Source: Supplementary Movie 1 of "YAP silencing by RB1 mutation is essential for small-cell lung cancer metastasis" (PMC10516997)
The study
The authors use human small-cell lung cancer (SCLC) lines, in culture and grafted into mice, to ask how the transcription co-activator YAP and the tumour suppressor RB1 bear on cell movement and metastasis. SCLC cells do not stick to normal culture plates and grow in suspension, so movement was assayed with cells squeezed in a thin gap under soft silicone (PDMS), the gap being set by 3 µm beads or 3 µm pillars.

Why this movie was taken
It is the control condition, H209 cells without induced YAP, for comparison with a separate movie of YAP-expressing cells. One panel, transmitted light, greyscale, with no fluorescent marker. The printed clock runs from 00;00;00;00 to 00;10;03;02, read here as about 10 min (hours;minutes;seconds;frames), over 230 frames. No scale bar is visible in the first and last frames. Which gap method was used is not stated, and the small dark dots are not identified.

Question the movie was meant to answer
What shapes do control H209 cells take under confinement, and do they move, how, and how fast?

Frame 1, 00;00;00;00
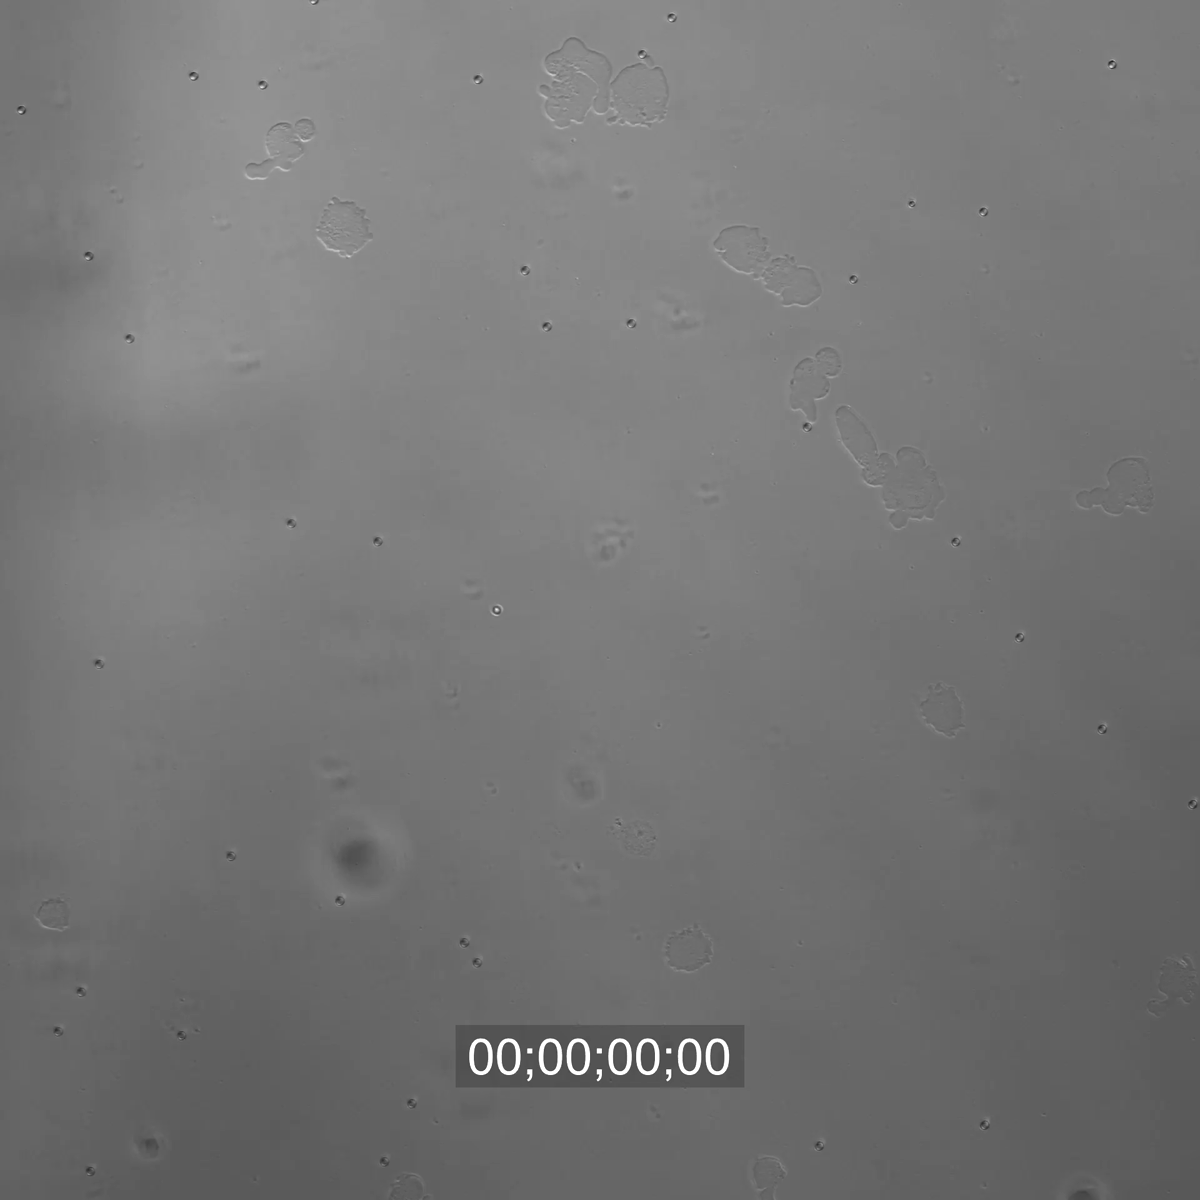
These are H209 small-cell lung cancer cells, which normally grow in suspension with little attachment to a substrate. Squeezed between two surfaces, such a cell could move without strong adhesions. In other confined, weakly adherent cells, compression raises myosin II contractility in the actin cortex. The resulting pressure pushes out membrane where it detaches from, or tears through, the cortex, making blebs. If one bleb stays large while cortex flows rearward, friction with the walls can carry the cell forward. The movie asks whether control cells, without induced YAP, do this and how fast.

The cells already look confined: their bodies are broad, with low-contrast interiors and thin edges, as expected of flattened cells. They are in at least two shape states. Several are roundish and fringed with small bumps, probably blebs around the whole cortex with no dominant front. Others are polarised or lobed, with one or more large, smooth, rounded protrusions, and one is elongated and smooth-edged. Some touch in pairs or small groups, so a lobe there could belong to a neighbour.

The small, uniform, irregularly scattered dots are probably the 3 µm spacer beads, since pillars would more likely form a regular array. One frame cannot show whether any protrusion is growing or any cell is migrating.

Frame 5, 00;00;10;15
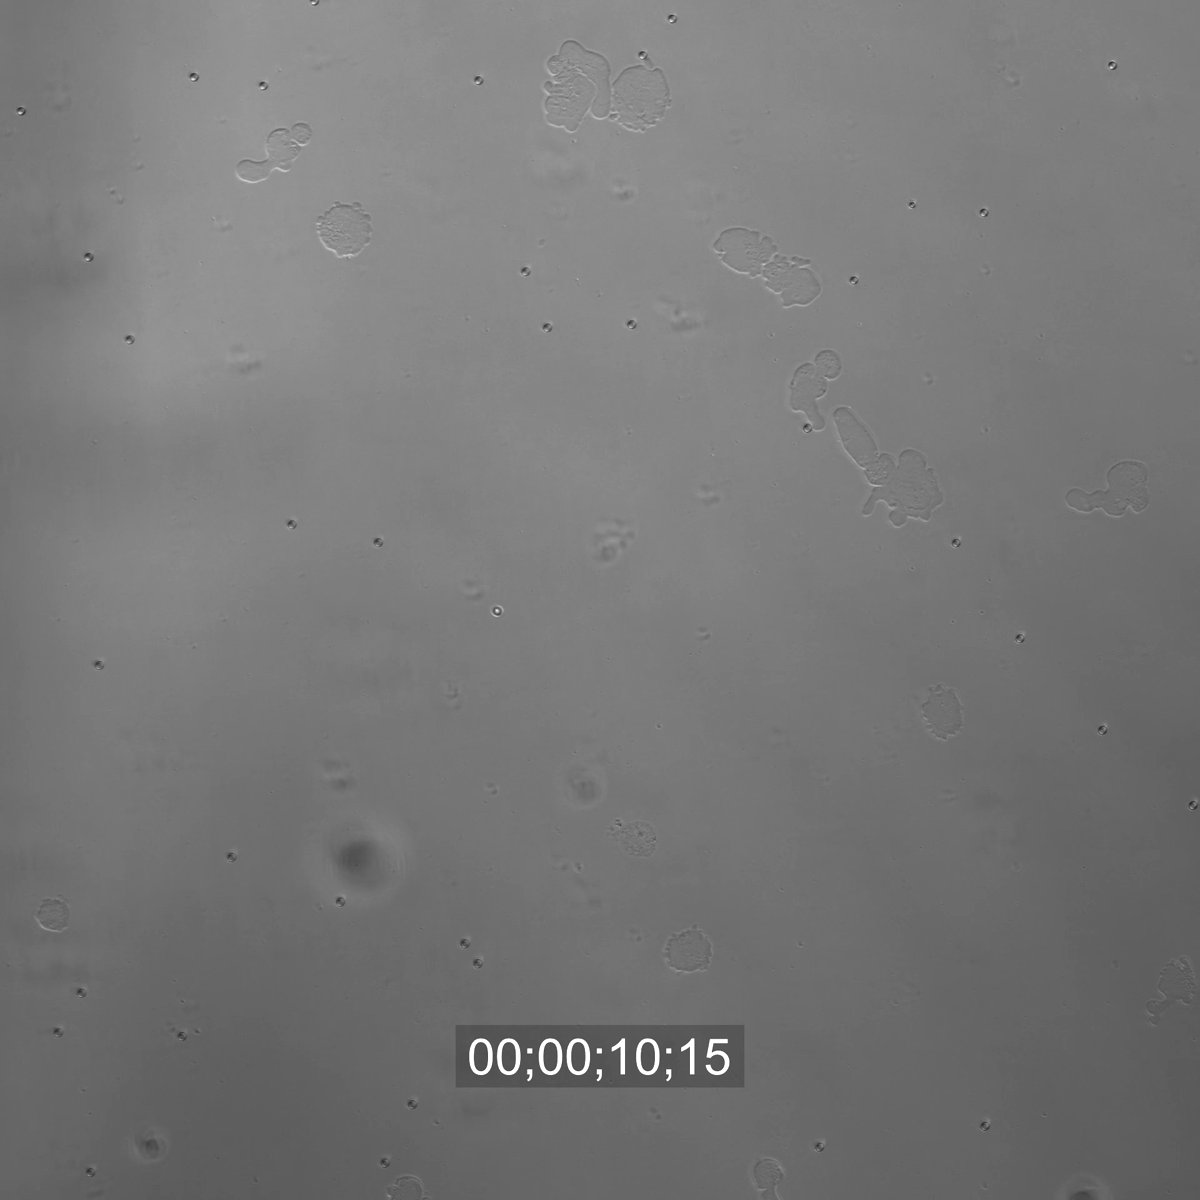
The polarised cells keep pushing out rounded protrusions, and at least one has begun to move as a whole. In about 10 s, the three-lobed cell near the upper left enlarges and advances its leading lobe by roughly one dot diameter (about 3 µm if the dots are the beads). Its body and small rear lobe follow a shorter distance, while the dots barely shift, so this is not just field drift. The lobed cell at the far right also extends its leading lobe, with less body movement. Another cell's lower protrusion lengthens past a neighbouring dot, and the lobed cell beside the elongated one puts out a new finger-like protrusion.

Such fast, smooth outgrowth fits pressure-driven blebbing, with cytoplasm probably flowing into weak spots in the cortex, although actin flow is not visible here. The roundish cells alter their fringe of small bumps but stay in place, consistent with forces that cancel without a dominant front.

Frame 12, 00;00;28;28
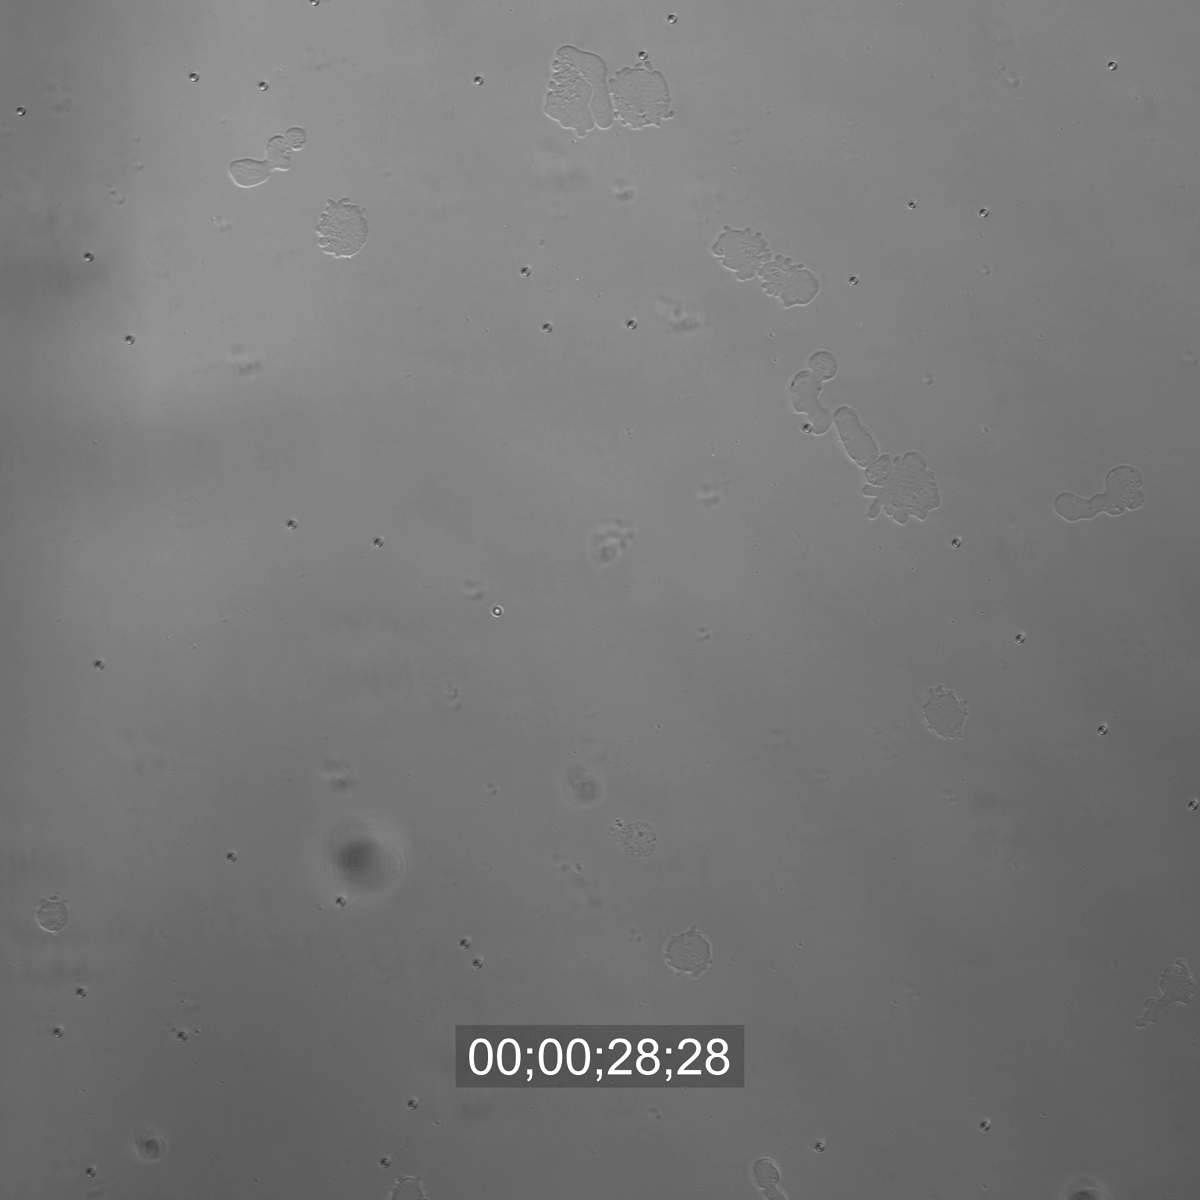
The polarised cells are moving contents into their leading lobes and pulling their rears along, so they are migrating as well as changing shape. In the three-lobed cell at upper left, the leading lobe widens and advances while the middle body shrinks and the rear lobe follows. The far-right cell does the same, its front swelling beyond a narrow neck. Over about 18 s, their fronts gain roughly 2–4 µm and their rears about 2 µm; the whole cells shift about 3 µm, or 9–11 µm/min if the dots are 3 µm beads. Rear cortex contraction probably squeezes cytoplasm forward through the neck, but this contrast cannot show myosin or actin.

The bumpy cell at the lower right edge is polarising too: it strings out a chain of small lobes about 4 µm ahead while its body lags.

Other cells do not hold a front. The cell beside the elongated one loses its large rounded lobes to many short bumps, and the neighbouring touching pair gains bumps where edges were smoother. Their cortex is probably resealing and contracting beneath old blebs while new ones open elsewhere. The isolated roundish cells still bleb in place.

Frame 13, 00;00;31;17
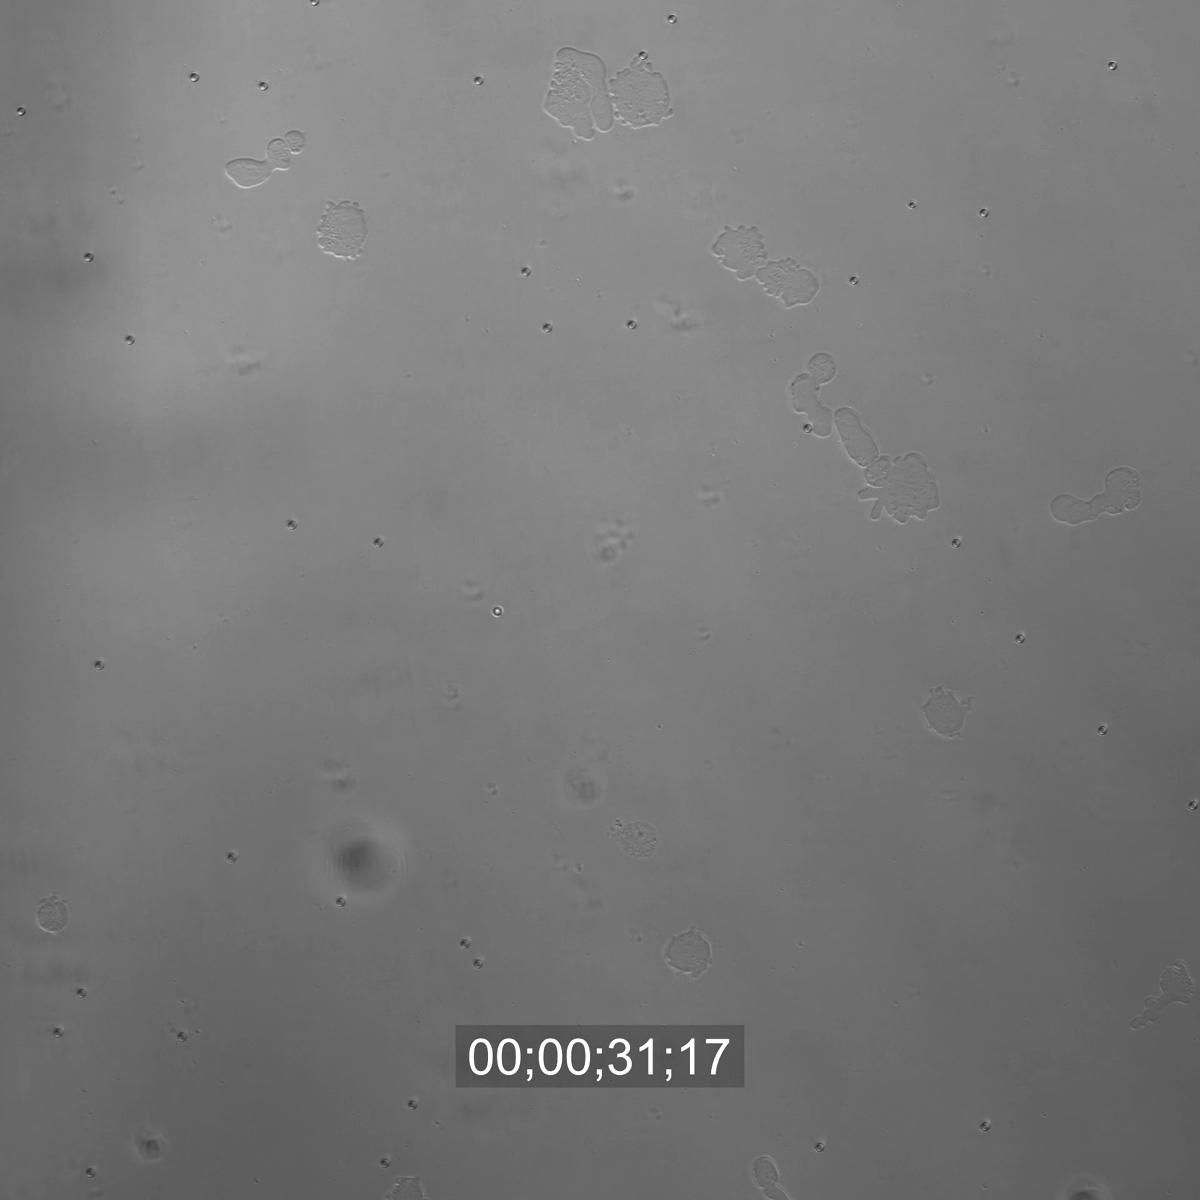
The two polarised cells keep moving as whole cells. Each recorded image stays on screen for about two clock readings, so this change took about 5 s. In the three-lobed and far-right cells, both the leading lobe and the rear shift forward by a fraction of a dot while the dots hold still. The front and rear therefore advance together, as expected if forward flow of contents is coupled to retraction behind the neck. The step is about 1 µm if the dots are 3 µm beads, which matches my earlier average of 9–11 µm/min, so the motion looks steady rather than jerky, though one step this short is error-prone.

Blebs turn over on the same timescale. The many-bumped cell beside the elongated one lengthens its side fingers slightly, and the isolated roundish cell at right enlarges one bump without moving its body. Their cortex probably yields at scattered sites, so pressure is released in several directions. The roundish cell near the clock and its granular neighbour barely change.

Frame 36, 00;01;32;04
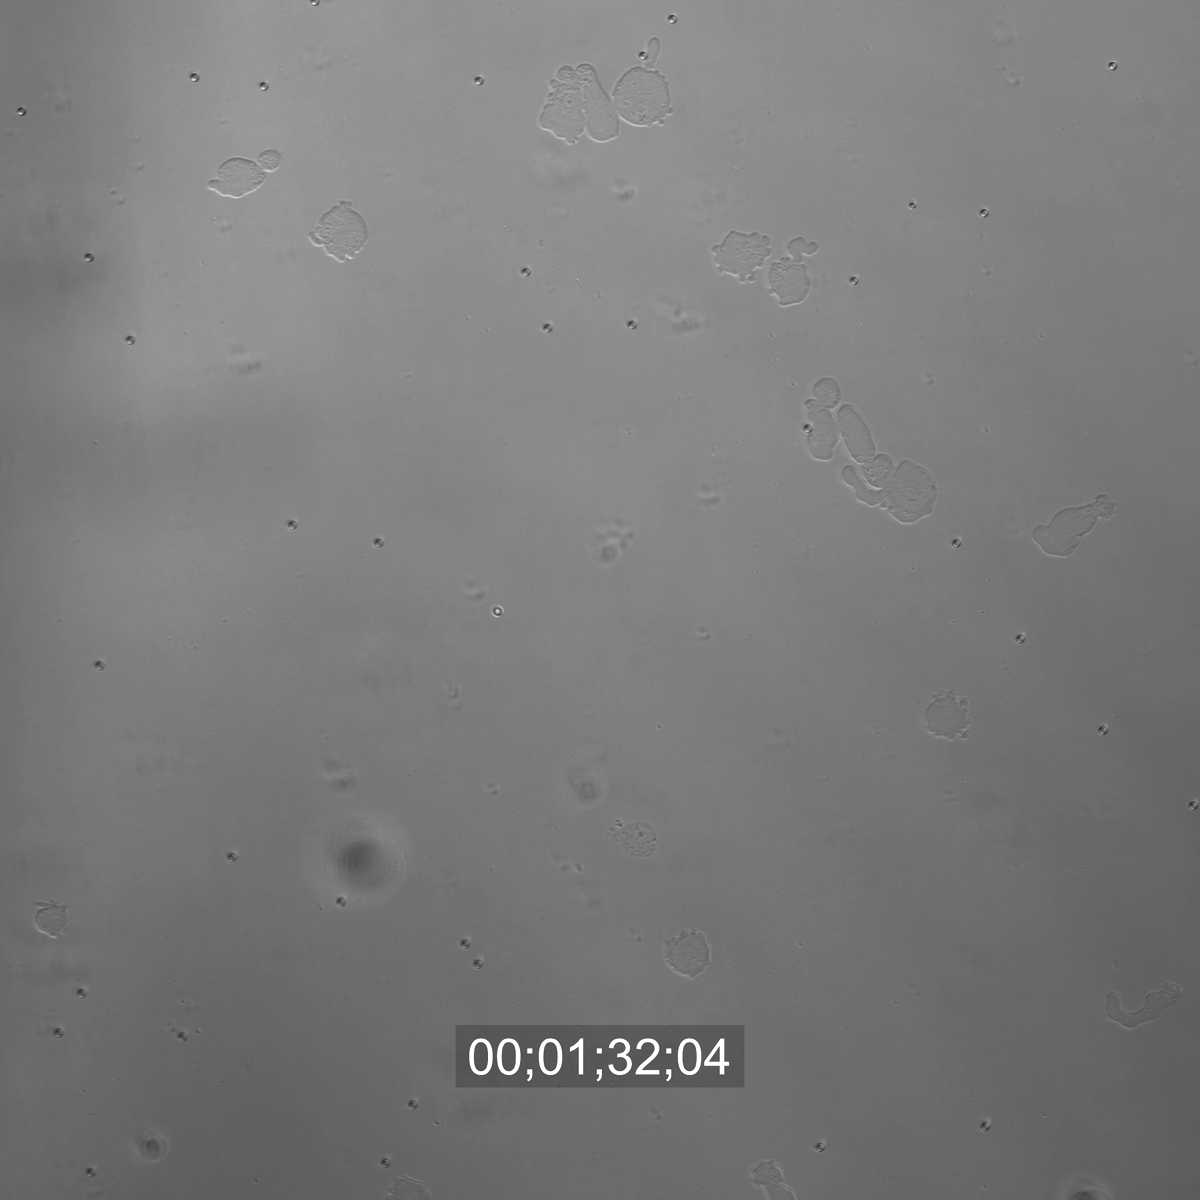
The polarised cells complete the transfer into their fronts, which makes this sustained migration. In the three-lobed cell at upper left, the middle body has merged with the leading lobe, leaving a small rear knob, and the far-right cell's neck has widened into a wedge with a shrunken, bumpy rear. Both moved about 6–11 µm in a minute if the dots are 3 µm beads, so their rate holds. Probably the rear cortex contracts while wall friction resists slip.

The cell at the lower right edge joins them: it absorbs its chain of small lobes into a smooth, curved front, draws in its bumpy rear and travels about 8 µm. The smaller lobed cell slides past its neighbouring dot alongside the nearly stationary elongated cell.

Polarity remains unstable elsewhere. The many-bumped cell smooths much of its outline and now has one larger side lobe, suggesting pressure release is concentrating there, but its body stays put. The touching pair separates, with new rounded lobes at the right-hand cell, while the isolated roundish cells keep blebbing in place.

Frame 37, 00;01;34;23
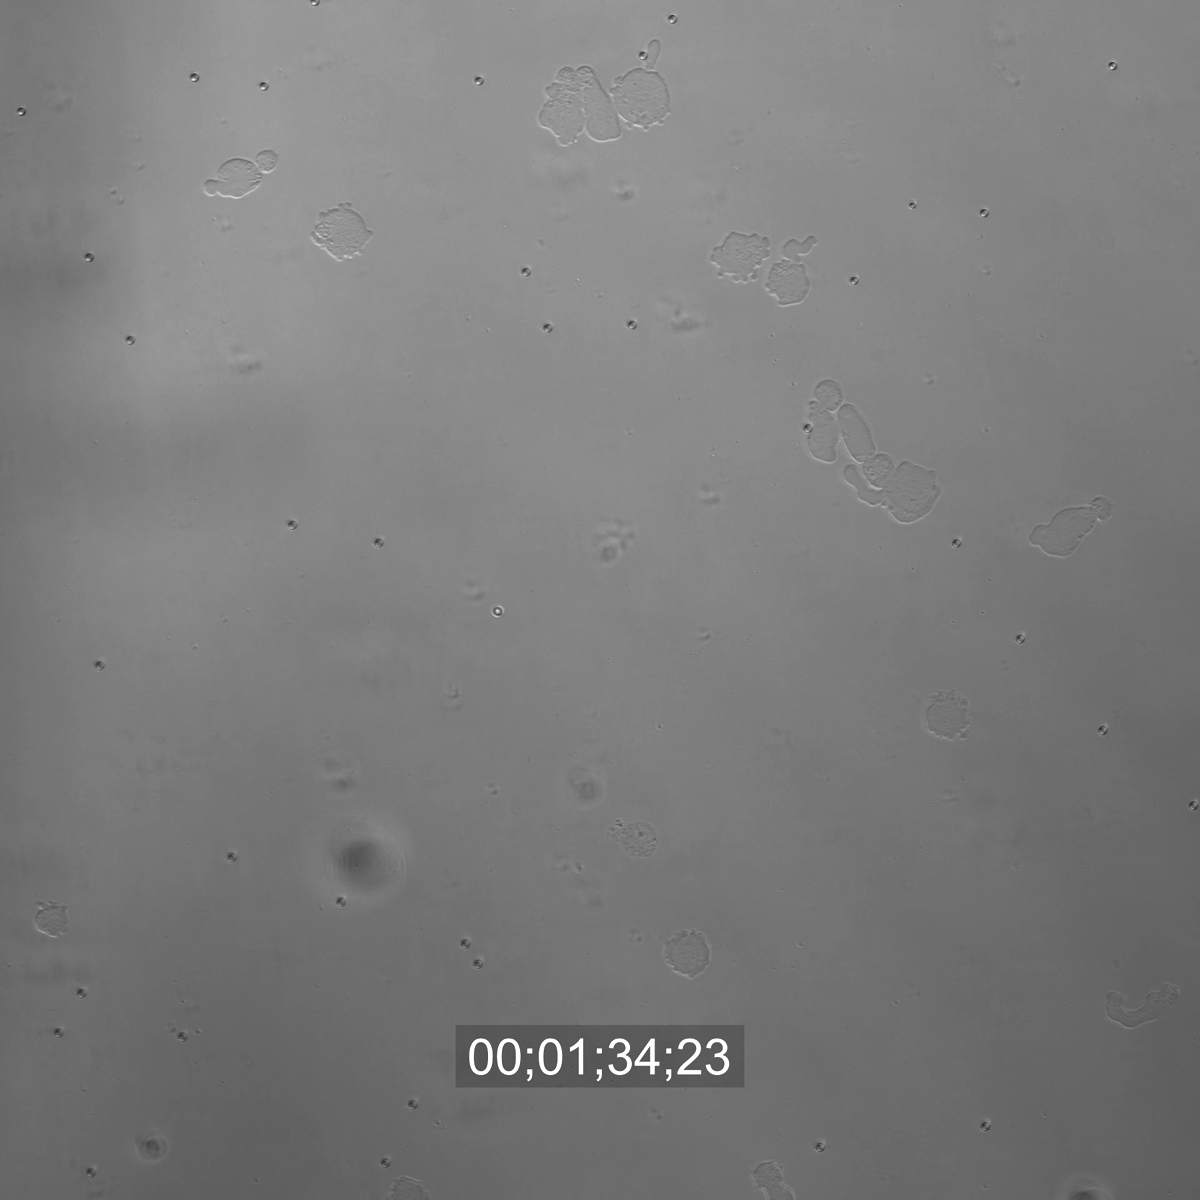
The two migrating cells begin another protrusion at the front they already have, so their advance looks like repeated blebbing at a stable pole. In one image step of about 5 s, the three-lobed cell at upper left turns its pointed tip into a small rounded lobe pinched off by a neck, and the far-right cell bulges a new lobe from its leading edge. Their rear knobs follow by a fraction of a dot, about 1 µm if the dots are 3 µm beads. That interval is too short to change the speed estimate. Probably the cortex gives way at the front, where it is weakest, while a contracting rear keeps up the pressure. The far-right cell's bumpy rear rounds into a smoother knob.

The rounded lobe at the right-hand cell of the separated pair lengthens and kinks away from the body, so it is still being filled, probably by cytoplasm forced through a narrow base. The roundish cell near the upper-left migrator gains bumps on its smoother side with little net movement. The roundish and granular cells near the clock hardly change.

